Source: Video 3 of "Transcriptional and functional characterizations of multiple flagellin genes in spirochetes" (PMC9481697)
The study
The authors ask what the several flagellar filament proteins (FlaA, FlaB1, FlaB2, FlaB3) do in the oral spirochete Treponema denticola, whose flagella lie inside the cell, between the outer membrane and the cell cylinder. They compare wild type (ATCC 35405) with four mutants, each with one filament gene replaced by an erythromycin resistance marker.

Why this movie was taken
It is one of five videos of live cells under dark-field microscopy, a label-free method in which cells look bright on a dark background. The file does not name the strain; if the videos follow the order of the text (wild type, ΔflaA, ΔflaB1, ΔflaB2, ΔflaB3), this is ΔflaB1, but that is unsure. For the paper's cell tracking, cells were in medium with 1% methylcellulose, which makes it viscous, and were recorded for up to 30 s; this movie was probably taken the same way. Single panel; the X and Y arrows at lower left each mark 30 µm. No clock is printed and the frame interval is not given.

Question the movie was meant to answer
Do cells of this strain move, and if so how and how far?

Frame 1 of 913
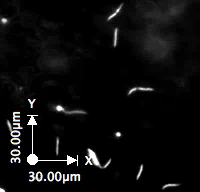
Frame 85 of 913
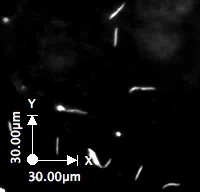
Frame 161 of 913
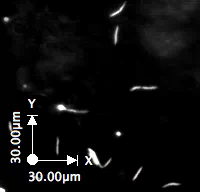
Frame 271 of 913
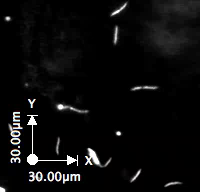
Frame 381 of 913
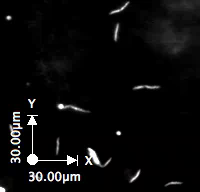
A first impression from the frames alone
Most cells turn in the same clockwise sense in the image plane. Seen: comparing first and last frames by eye, the lower-right rod and the uppermost cell each turn about 25° clockwise, the lower-left rod about 15-20° and the hooked central cell about 10°. The second rod tilts up to about 8° the same way before partly returning, and the curved cell tilts a few degrees the same way. The cell with the round body turns little; none clearly turns the other way. The notes give separate tilts but not the shared sense. Two readings (inference): a sheared or circulating flow, supported because upper objects move one way while both lower rods creep roughly the other; or a chiral surface effect, in which rolling cells near glass all veer the same way. The curved cell lies low yet drifts with the upper objects, so flow in one plane does not fit everything.

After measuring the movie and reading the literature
Slow-swimming spirochetes in one field turn alike
In one film of a spiral gum bacterium, three of seven cells turn clearly clockwise, two slightly and none clearly the other way; another film leans clockwise too and a third leans the opposite way, but the cells are few and the cause is untested.

Treponema denticola swims with flagella hidden inside the cell. In this field the cells creep by at most about one body length, and the first reader saw that they turn alike.

What is missing comes first. No killed cells, second glass face or focal height exists, and each strain has one field. The two mechanism tests that could be run gave no support: turning did not follow axial travel in any of five movies, and in V3 it did not rise with rolling wobble, an imperfect proxy. The cause is therefore untested.

The observation stands. Of seven cells, three turn clearly clockwise (25°, 23°, 16°), two slightly (8°, partly a hook straightening; 4° after swinging back), two hardly, none clearly the other way. Only two of six beat their own sign-flip null; the shared sign gives p = 0.03, uncorrected for having been noticed first.

Simple flow explains less than suggested. The lower rods' "opposite creep" is largely along their own axes, and cells turn at different times. But spots and haze drift unevenly, near-horizontal cells turn least as shear would have it, and the affine flow fit is too poor to exclude flow here.

Across movies, Video 1 leans clockwise (5 of 5 long tracks), Video 5 counterclockwise (5 v 3 of 9; 3 v 3 at a higher threshold), Videos 2 and 4 neither. Spots in Videos 1 and 5 hardly rotate while cells turn by tens of degrees, though Video 1 has only four spot tracks. Movies differ in sense at every track cut (p 0.001-0.03). Within-movie agreement, however, goes from p = 0.001 to 0.011 to 0.088 as only longer tracks are kept, and without Video 3 from 0.014 to 0.050 to 0.34. Cells may also touch or be sisters, so are not surely independent.

I put handed turning near glass at about 35%, chance agreement among independently bending swimmers at about 35%, and flow at about 25%. The data do not choose.

The paper reports reduced motility and mean velocity; Figure 4 and Appendix pages 2-4, including the tracking in Figure S5, show no turning direction. Surface-set circling is known in E. coli (PMC4438609). No spirochete case appeared in open searches, which is limited evidence of absence.

Next: film one strain at the lower and upper glass with beads and killed cells. A sense that flips with the surface and vanishes in dead cells would decide it.

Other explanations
1) Independent turning of bent or curved swimmers with a chance run of signs, about 35%, as likely as the leading reading. For: 3 large turners of 7; 2 of 5 movies unbiased; coherence without V3 is p 0.014-0.34. Against: V1 one-sided at all settings for long tracks (6 CW, 0 CCW of 7), and movies differ.
2) Flow or shear in V3, about 25%. For: spots drift right unequally (10.0, 0.6, 15.2 px) and 3 of 3 near-horizontal cells (hooked, curved, round-body) turn least among non-vertical cells, as shear predicts. Against: unshared timing; axial motion of rods; affine fit predicts only -1.4 to +1.2°, but with residuals up to 6.8 px and three spots at unknown depth that fit cannot exclude flow. V1 rests on 4 spot tracks (2 of them close together, perhaps one object) and V5 on 12.
3) Camera rotation, under 1%: 2 of 7 cells in the same frames do not turn.
4) Shape or roll seen as tilt: part of the hooked cell and the curved cell's wobble, not the straight rods.
5) Strain: not separable from field and focus.

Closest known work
Nearest, opened: PMC4438609, E. coli circles CW near a solid wall and CCW near a liquid-air interface by counter-rotation of body and flagella. Same: a surface-set shared sense. Different: external flagella, fast swimming, simulation. What would be new: the turning bias in slow spirochetes with internal flagella, as a description only. PMC13078776: abstract only, E. coli CW circling. Passages opened: PMC8837006 and PMC7419657, Leptospira crawling by rotation of the cell cylinder, no turning handedness in passages returned; PMC7434897, no match for turning words; PMC8609358, Borrelia motor structure. Searches found no spirochete case; they match open titles and abstracts only, so older or closed work could hold it.

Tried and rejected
Whole-image rotation: excluded by non-turning cells. Rolling proxies (wobble in angle, length, width) v turning in V3: no support; a synthetic 12-cycle, 2° wobble was recovered at 12.5 cycles, yet peaks in immobile spots look similar, so roll rate is not secured. Axial travel v turning in 5 movies: no relation; windowed in V3, rho -0.50 to 0.01, best p 0.06. Affine flow: poor fit in V3; too few spots in V3 (2) and V4 (1) for a spot-only fit. Coherence across movies: lost at the longest track cut. Left-edge cell and clump: angle jumps from text or merging, not used.

